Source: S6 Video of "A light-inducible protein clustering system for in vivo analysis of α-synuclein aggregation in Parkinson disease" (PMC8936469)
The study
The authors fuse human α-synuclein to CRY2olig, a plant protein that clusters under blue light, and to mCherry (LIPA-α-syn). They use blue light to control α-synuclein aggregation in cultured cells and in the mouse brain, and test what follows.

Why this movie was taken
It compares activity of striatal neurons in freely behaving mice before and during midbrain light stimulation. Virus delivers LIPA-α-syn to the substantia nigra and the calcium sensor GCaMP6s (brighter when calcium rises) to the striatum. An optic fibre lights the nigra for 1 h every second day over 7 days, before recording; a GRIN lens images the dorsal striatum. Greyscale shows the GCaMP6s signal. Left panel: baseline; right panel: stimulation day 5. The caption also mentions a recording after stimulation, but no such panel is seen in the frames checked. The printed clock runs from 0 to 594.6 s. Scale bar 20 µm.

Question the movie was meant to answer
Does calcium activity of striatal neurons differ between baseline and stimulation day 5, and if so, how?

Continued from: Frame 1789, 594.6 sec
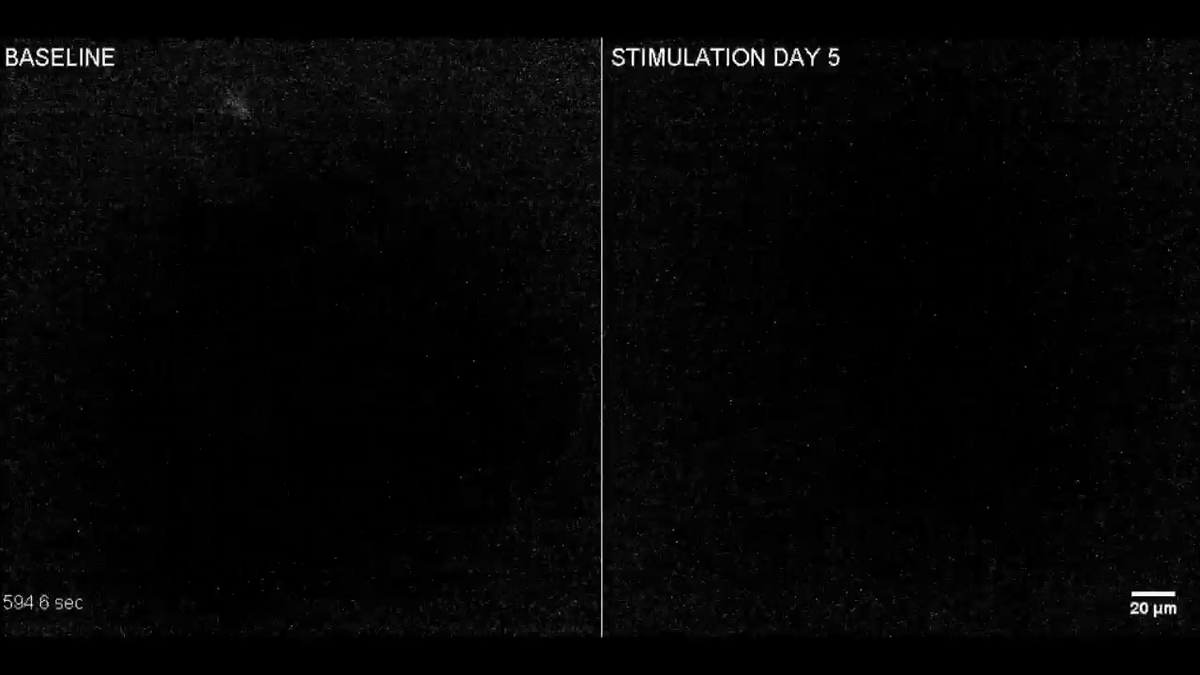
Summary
Striatal neurons, mostly spiny projection neurons, rest hyperpolarised and fire when cortical and thalamic glutamate inputs converge. Nigral dopamine tunes that response. Spiking lets calcium in, and GCaMP6s reports it, lagging and outlasting the spikes.

At time zero one day 5 neuron was bright while baseline was nearly dark. That same cell, with its branches, dominates day 5: it fired repeatedly to about 31 s, again from 37.6 s, stayed lit from 73 to about 114 s and burst at 132 s with its dendrite lit, probably through repeated spike trains. Until about 150 s many other day 5 cells joined it. Day 5 then fell largely quiet, with no cell body lit from about 173 to 233 s, apart from a strong burst at 238 s, weak sequences at 347 to 358 s, isolated cells at 379, 424, 435 and 447 s, a group at 462 to 474 s and one cell at 576 s.

Baseline neurons instead kept rotating through small, partly overlapping ensembles with pauses, for example at 227.8, 345.0, 400.0, 440.2 and 577.0 s, probably under shifting shared input. Individual cells were reused many times. Active cells in both sessions cleared their calcium.

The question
The movie answers this partly. Activity differs in its timing. Strong cell-level signal is present on day 5 in about 86% of images before 150 s but only about 10% afterwards, against roughly 40 to 75% in every 150 s stretch at baseline. By a rough count, day 5 lit more sites than baseline in the first 155 s (about 39 against 24) and far fewer later. So day 5 is neither simply more nor simply less active. Neither event strength nor duration separates the sessions: baseline cells were also brilliant (201, 385, 451 and 583 s), and one stayed lit from about 384 to 400 s.

Sparse later recruitment fits weakened dopamine support; in mice with dopamine lesions, fewer direct-pathway neurons become active (PMC8163504). But this movie shows no dopamine, aggregates or behaviour, and striatal events are rare in immobile mice (PMC8163504). One recording per session, unmatched cells, possible focus or scaling differences and frame-by-frame background removal, which can hide faint signal when bright cells are present, prevent a rate estimate or a causal claim. Familiar day 5 cells firing at their old positions up to 576 s make loss of the field an unlikely cause of the late quiet.

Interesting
1. Day 5 activity is front-loaded, dense before about 150 s and sparse afterwards. The mouse may have changed from moving to resting, or weakened drive may make firing episodic. I am sure of the pattern, not its cause. Record longer with tracked movement, in stimulated mice and light-only controls.

2. The branched day 5 neuron has events lasting many seconds, with dendrites lit in some parts but not others, and its late signal shrinks to a core about 6 to 8 µm wide. Trains of spikes with dendritic calcium entry, rebounding at 143 s, may explain the length, and a nucleus that clears calcium late may explain the core. At 238.8 and 447.2 s the centre was instead darker than the rim, which fits a nuclear lag but needs better resolution. I am moderately sure, since cells may overlap in depth. Use two-photon imaging with a nuclear marker and a nucleus-excluded sensor, plus patch recording with and without L-type or NMDA blockers.

3. Baseline neurons are reused in different groups. Two neighbours about 16 µm apart fire sometimes together and sometimes apart between 383 and 455 s, with almost no correlation, while another close pair of spots rises and falls in step throughout and may be one cell and its process. This fits partly shared inputs; confidence is moderate. Test cell-pair correlations against shuffled data, and label D1 and D2 cells.

